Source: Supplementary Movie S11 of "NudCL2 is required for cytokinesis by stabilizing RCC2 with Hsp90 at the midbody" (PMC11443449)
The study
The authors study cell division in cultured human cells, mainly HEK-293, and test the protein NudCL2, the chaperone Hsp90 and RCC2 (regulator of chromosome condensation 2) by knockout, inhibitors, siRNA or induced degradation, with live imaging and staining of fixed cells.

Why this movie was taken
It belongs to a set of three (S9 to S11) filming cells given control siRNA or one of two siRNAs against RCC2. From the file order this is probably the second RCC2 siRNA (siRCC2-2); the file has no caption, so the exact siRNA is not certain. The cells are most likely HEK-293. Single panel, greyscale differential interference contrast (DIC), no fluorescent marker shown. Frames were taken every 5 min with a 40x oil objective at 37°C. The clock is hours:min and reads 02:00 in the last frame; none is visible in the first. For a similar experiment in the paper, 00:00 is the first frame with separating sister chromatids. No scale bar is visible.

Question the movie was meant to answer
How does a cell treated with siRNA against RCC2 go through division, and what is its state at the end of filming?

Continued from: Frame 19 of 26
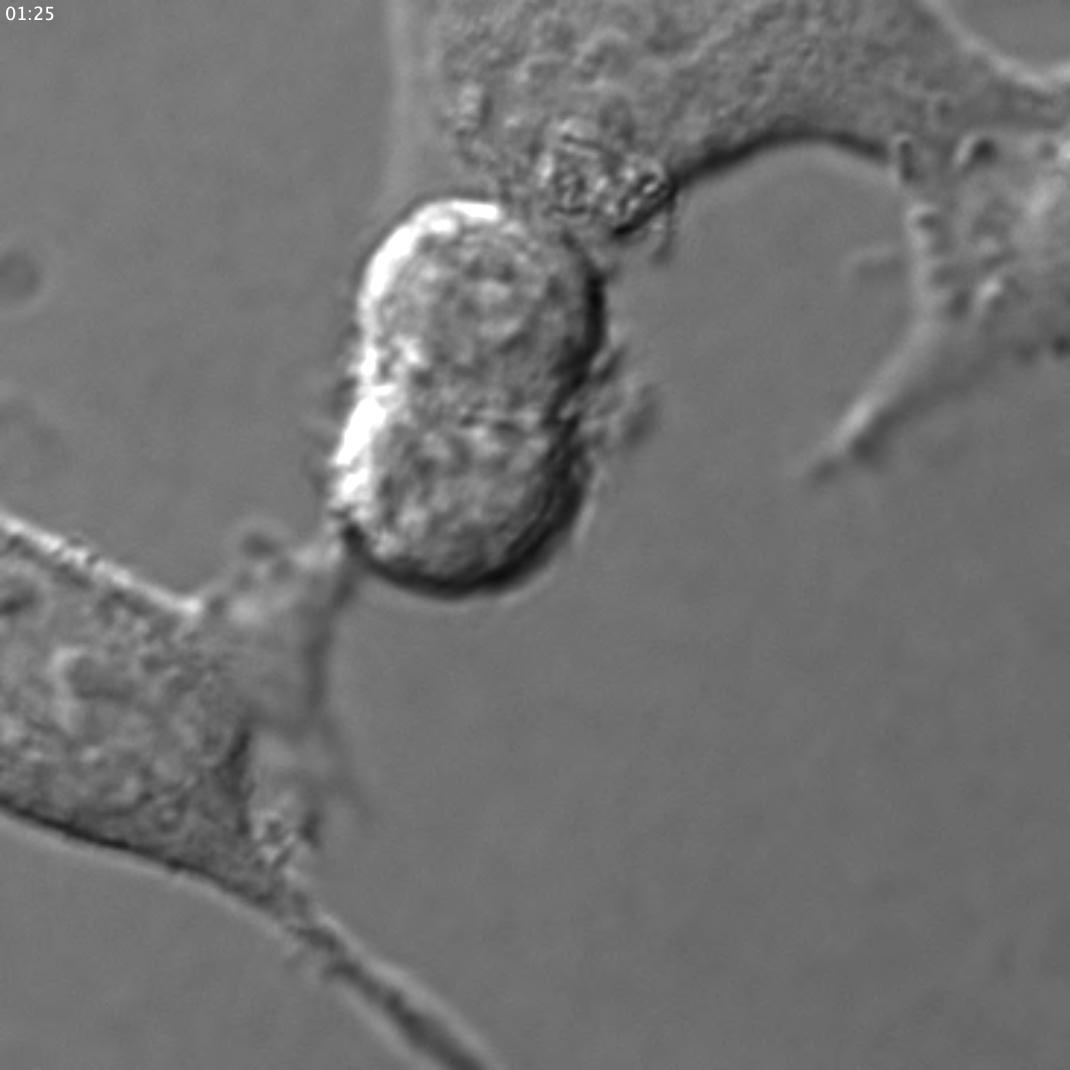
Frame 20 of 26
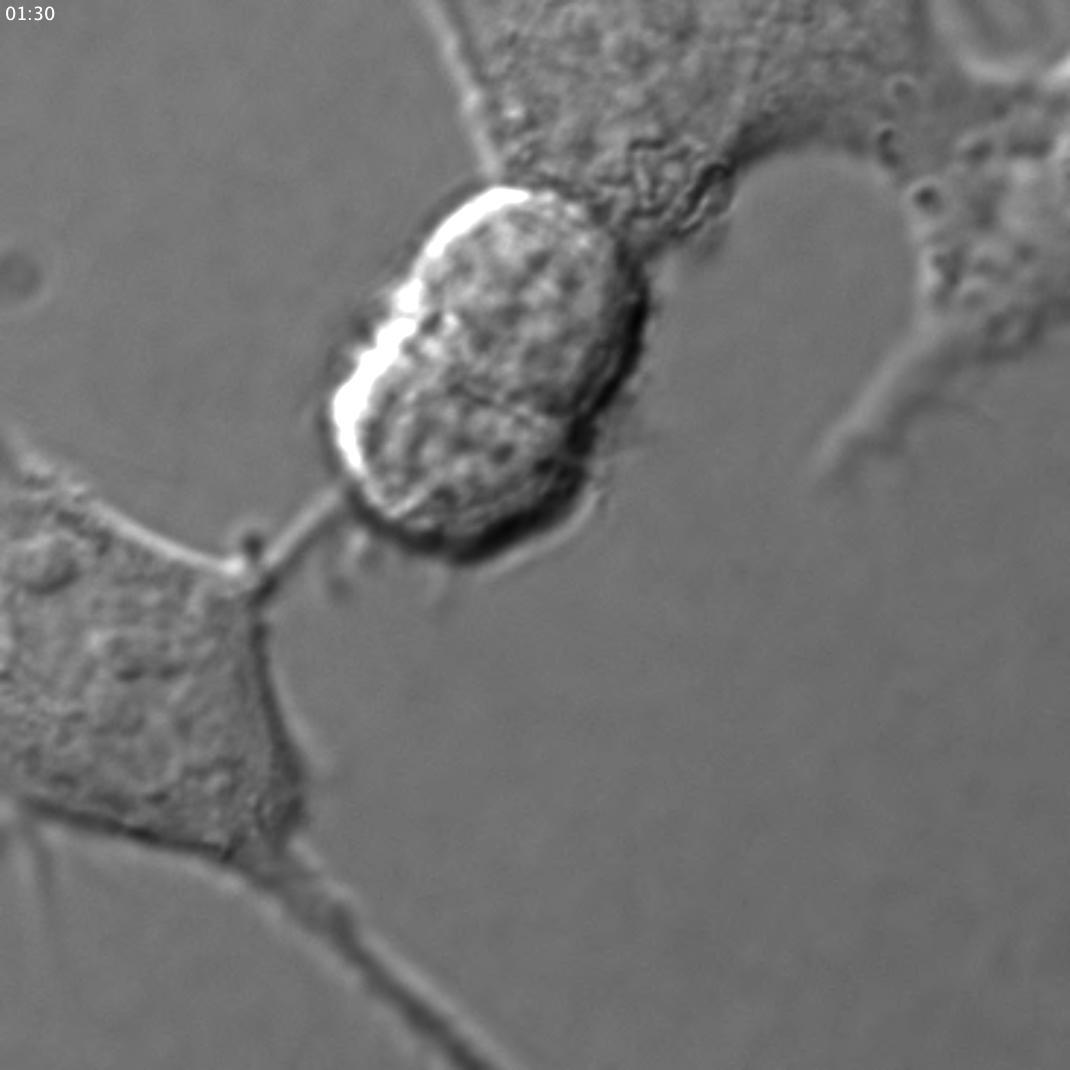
The daughters keep a boundary between them, and it is somewhat clearer than five minutes ago, so the faded seam then was probably a matter of tilt rather than fusion. A fine line now runs inward from the deeper notch to about mid-waist. Beyond it, towards the shallow opposite notch, I cannot follow it through the granular cytoplasm. Two tightly pressed cortices would give this picture, but so would a furrow that has partly reopened around an uncut bridge, so regression stays possible.

The half touching the other cell, which I called the smaller daughter, now looks at least as large as its sister. The two differed by only about a tenth in diameter to begin with, so tilt is enough to explain this and it is no sign of cytoplasm moving between them.

The spread neighbour's broad arm has collapsed into a thin, straight tether on the larger daughter, as expected when a cell retracts under tension but stays attached at one point. The pair has swung and moved along with the other cell, so attachment there seems stronger. The ruffle at the waist has gone. Neither half has flattened 90 minutes after presumed anaphase onset.

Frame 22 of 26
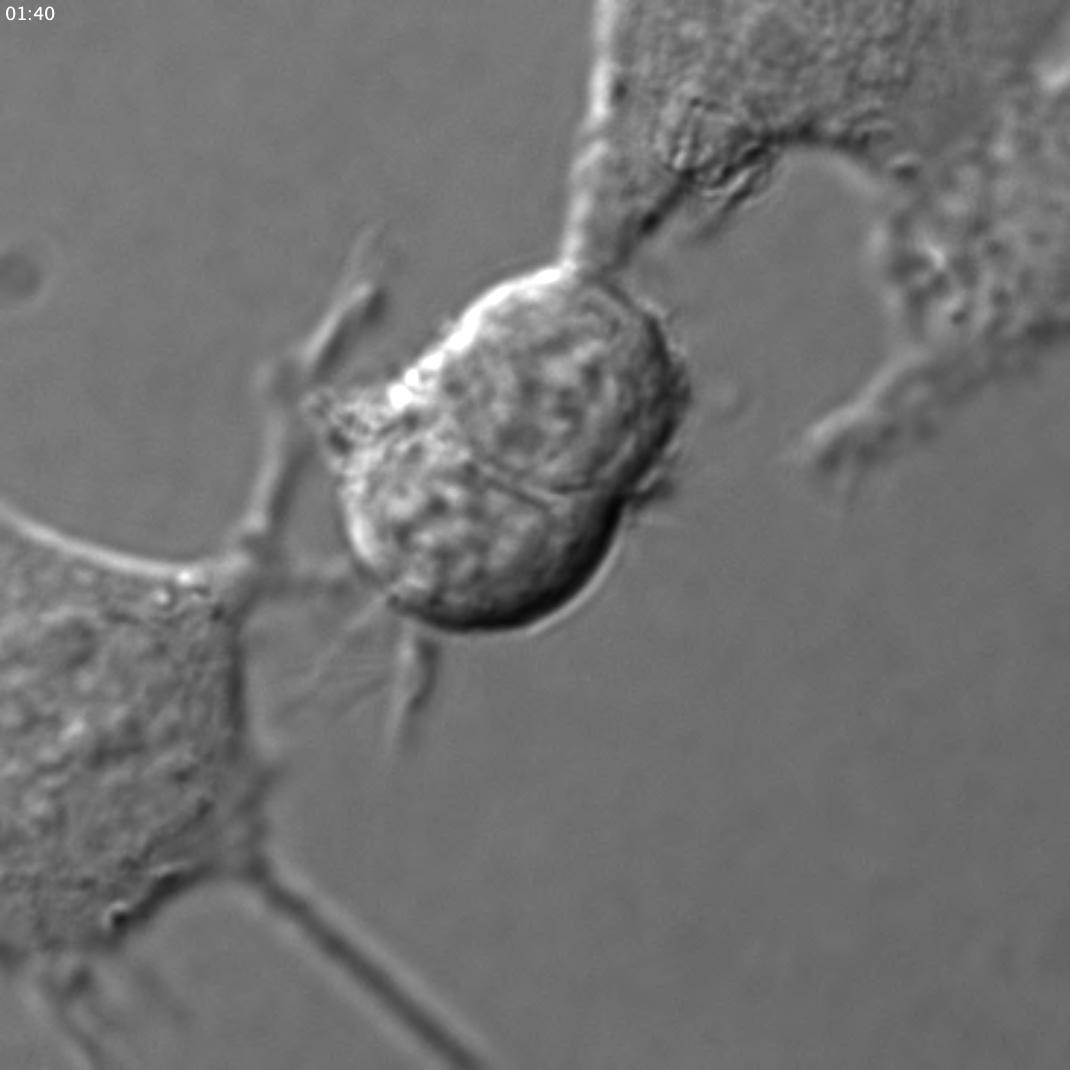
The daughters are still two lobes with a boundary between them, and they are now sending out processes. At 01:35 a deep notch on one side made the pair clearly two-lobed. By 01:40 that notch has filled with a rough, ruffle-like protrusion, while the opposite one is shallow. A sharp line crosses much of the waist, and towards the shallow notch it splits into two borders with a wedge between them. Pressed plasma membranes of two cells would meet like this, although one border could be the edge of a nucleus.

Each half seems to contain a large, rounded area, clearest in the half next to the other cell, where a fine edge lies inside the cell margin. These are probably re-formed nuclei. If the sharp line were nuclear, the pair could be one binucleate cell after furrow regression, but DIC cannot settle this.

Fine fibres and a spike now extend from the half nearer the spread neighbour, probably adhesion-probing filopodia or retraction fibres. The bodies themselves have not flattened: the pair covers no more ground than it did at 00:45. The other cell's contact has narrowed to a stalk, and the neighbour's tether has given way to a faint strand.

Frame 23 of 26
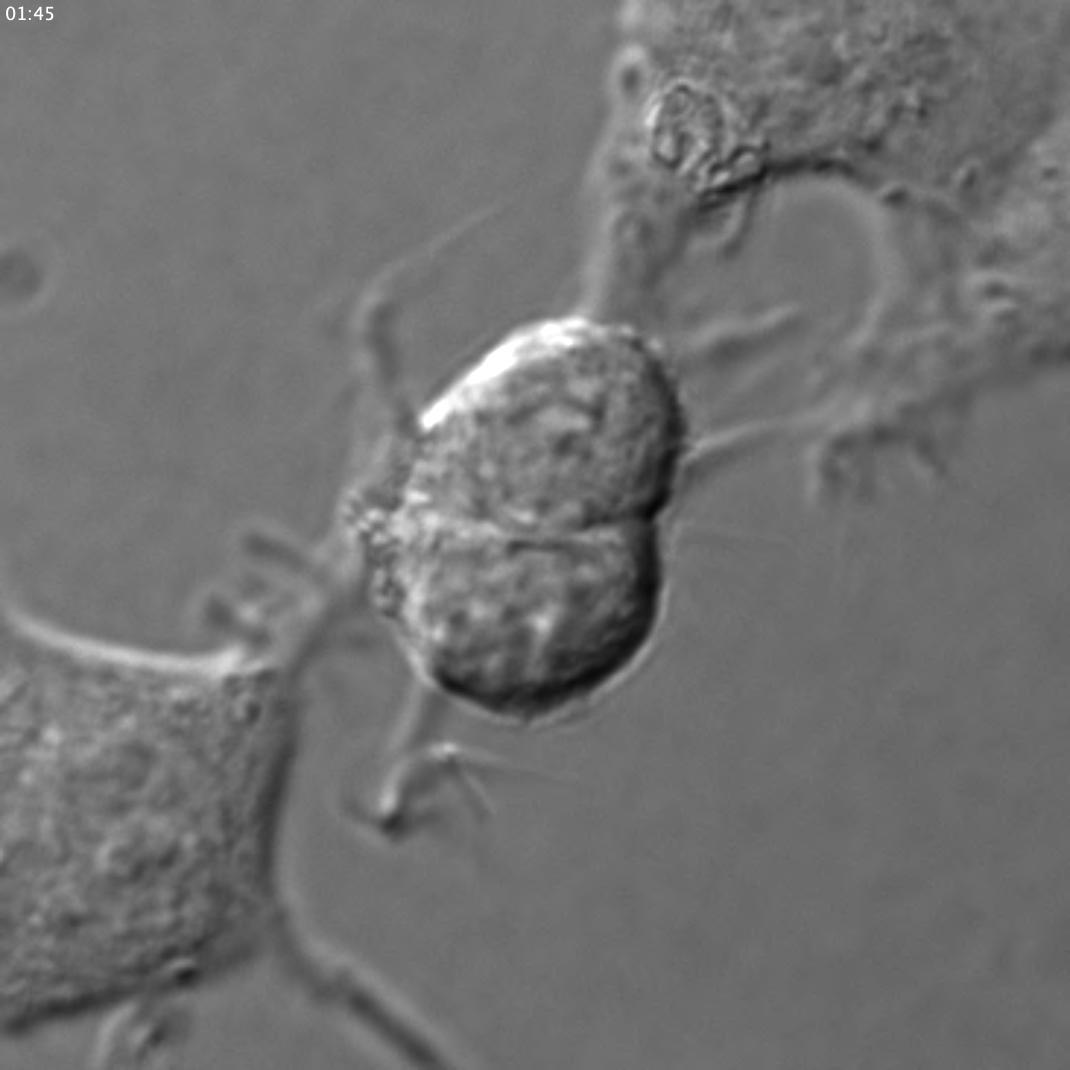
The daughters now look more like two pressed cells than one binucleate cell. The line between them continues from the notch on the free side across most of the pair, fading only near the rough material at the opposite side. A line that meets the outer notch is better explained by facing plasma membranes than by the nuclear edges I considered last time. A partly reopened furrow or uncut bridge could still hide under that rough side, so abscission remains unproven.

The large rounded outlines I took for nuclei are no longer clear in either half, probably because focus or tilt changed, so nuclear number stays open.

The spike beneath the half nearer the spread neighbour has become a longer process with a forked, fibre-bearing tip. If it belongs to that daughter, this favours active protrusion over a retraction fibre. Thin strands also now link the other half to the other cell. Yet both bodies remain domed, so respreading is limited to processes 105 minutes after presumed anaphase onset.

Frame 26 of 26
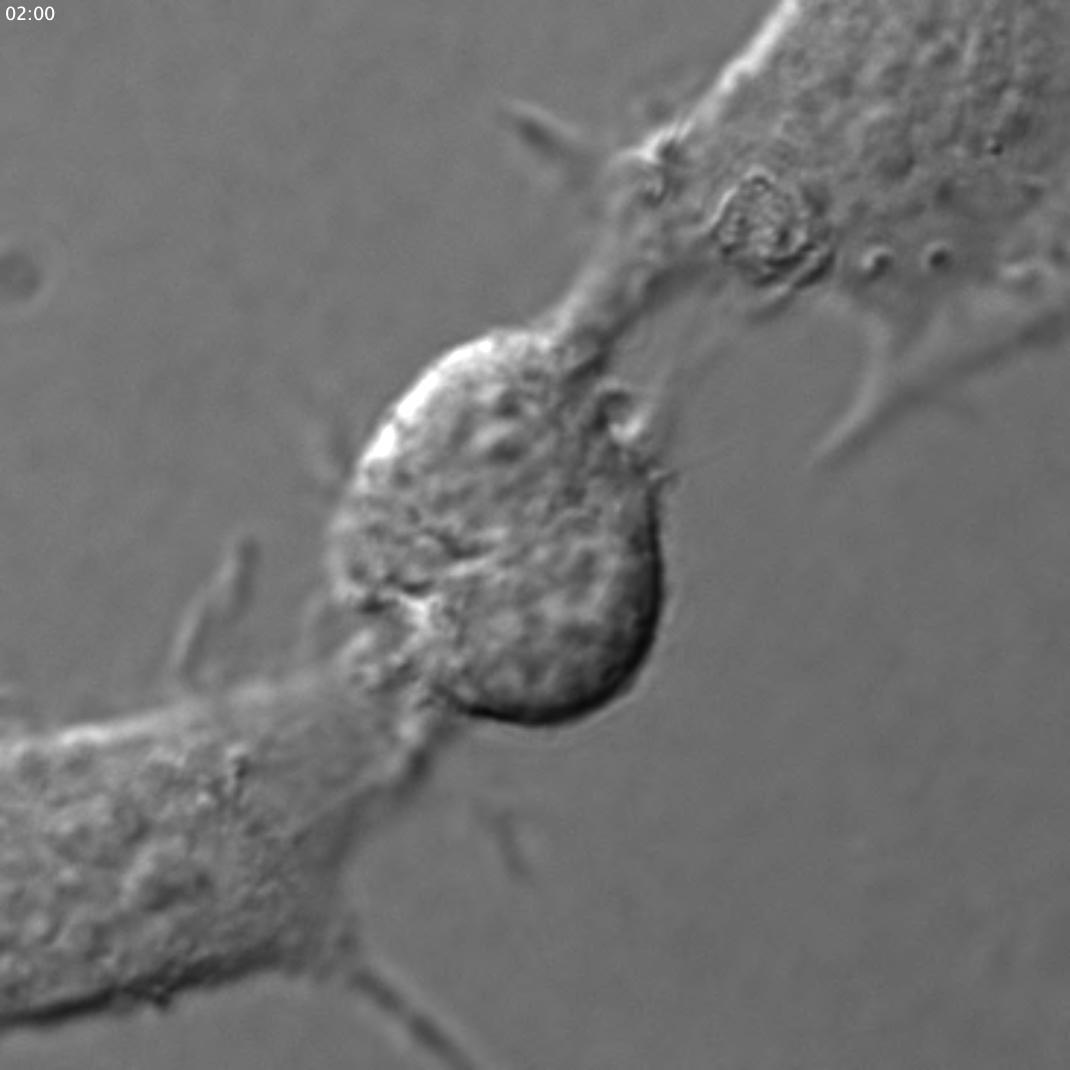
The two daughters are probably merging back into one cell, as expected if the furrow regresses around an uncut intercellular bridge. The boundary that crossed nearly the whole waist at 01:45 went within 15 minutes. The notch on the free side had smoothed out by 01:50, and the line broke up and faded. By 02:00 that flank is one convex contour with granular cytoplasm apparently continuous behind it. Only a short, oblique crease remains, running inward from the rough opposite side. One daughter sliding over or under the other could still hide a boundary.

The half nearer the other cell showed a rounded area with dark, nucleolus-like spots by 01:55, probably a re-formed nucleus. Its partner is not clear, so a binucleate state is likely but unproven.

The spread neighbour's lamella has reached the pair, and the other cell's stalk has thickened; the body itself remains domed two hours after presumed anaphase onset.

This cell thus entered anaphase and furrowed at the pace of the normally dividing companion cell, but probably failed to complete cytokinesis. That companion is itself still joined to its sister's side by a thin, nodule-bearing strand at 02:00, probably an uncut bridge, so lateness of the cut alone would not explain merging. The outcome fits a late role for RCC2 in keeping the bridge narrow and stable, though one DIC cell cannot prove it.

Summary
A dividing human cell normally separates its chromatids, closes an actomyosin ring between them, and holds the daughters apart on a bridge until ESCRT proteins cut it. This cell, probably RCC2-depleted, started as a taut mitotic sphere and went through the early steps at a normal pace. It elongated by 00:05, furrowed at 00:10 and formed two rounded daughters by 00:20, with brief polar blebs that were pulled back. The cleft stayed sharp until about 01:05, while neighbouring cells apparently pulled the pair about.

From 01:10 the daughters were packed together and partly overlapped. Their boundary was hard to follow at times, faintest about 01:25 to 01:35, but it never disappeared, and at 01:45 it again crossed nearly the whole waist. It then went within 15 minutes: the free flank smoothed out by 01:50, and by 02:00 the pair was one domed body with a short crease. The likeliest reading is that the furrow regressed around an uncut bridge, perhaps because the cortex was poorly anchored there, but no bridge was ever resolved. In other human cells, loss of proteins that tie the membrane to the cortex lets the furrow close and then regress late (PMC6933522). The body here had put out processes but had not flattened.

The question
The movie answers this partly. The cell elongated as in anaphase and furrowed without visible delay (frames 2 to 6), so any RCC2 loss did not block these steps; segregation accuracy cannot be judged. It ended at 02:00 as probably one merged, likely binucleate cell (frame 26), after a boundary that lasted until 01:45 (frame 23). Late cytokinesis failure is therefore the best reading.

The companion films support it. In S9, probably the control, the furrow also closes down by 00:15, but the daughters spread and move apart on a stretched bridge; at 02:00 a thin, nodule-bearing strand still links them. In S10, probably the first RCC2 siRNA, two daughters form by 00:10, one spreads while the other stays round, and from about 01:30 they blend into a single spread body. The difference from S9 is therefore in keeping the daughters apart, not in a late cut.

Overlapping or rotated daughters could still hide a boundary here, and only one probable nucleus was clear (01:55). Each condition is one cell, and the films' identities are inferred from file order. A causal role for RCC2 needs confirmed knockdown, many cells and a rescue.

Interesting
1. The boundary lasted about 90 minutes after the furrow closed, then went in 15. A bridge that gives way abruptly would do this, but the daughters may have been joined from 01:10 behind the rough side and only finished merging later. Confidence in the late loss is fair, in its cause low. Three-dimensional imaging of a membrane marker with anillin or active RhoA, plus photobleaching of cytoplasmic GFP in one half, would separate these.

2. The cell bodies stayed domed two hours after presumed anaphase onset, and the pair drew closer, becoming about a fifth shorter end to end between 00:45 and 01:35. In the normally dividing companion, one daughter was flat by 00:30. Daughters that do not crawl apart may fail to stretch and thin their bridge, so poor adhesion could contribute to the failure. Yet in S10 one daughter spread early and the pair still merged, so rounding is not required. Paxillin and phospho-myosin imaging, with adhesion varied by coating, would test this.

3. Neighbours apparently pulled the pair through attachments that thinned, shifted and re-formed. In HeLa cells, tension on the bridge inhibits abscission (PMC9730121), whereas human fibroblasts released from suspension can use traction to finish it (PMC5823655), so the effect here could go either way. I am fairly sure of the pulling, but its effect is a guess. Isolated cells on micropatterns, or laser cutting of tethers, would test it.

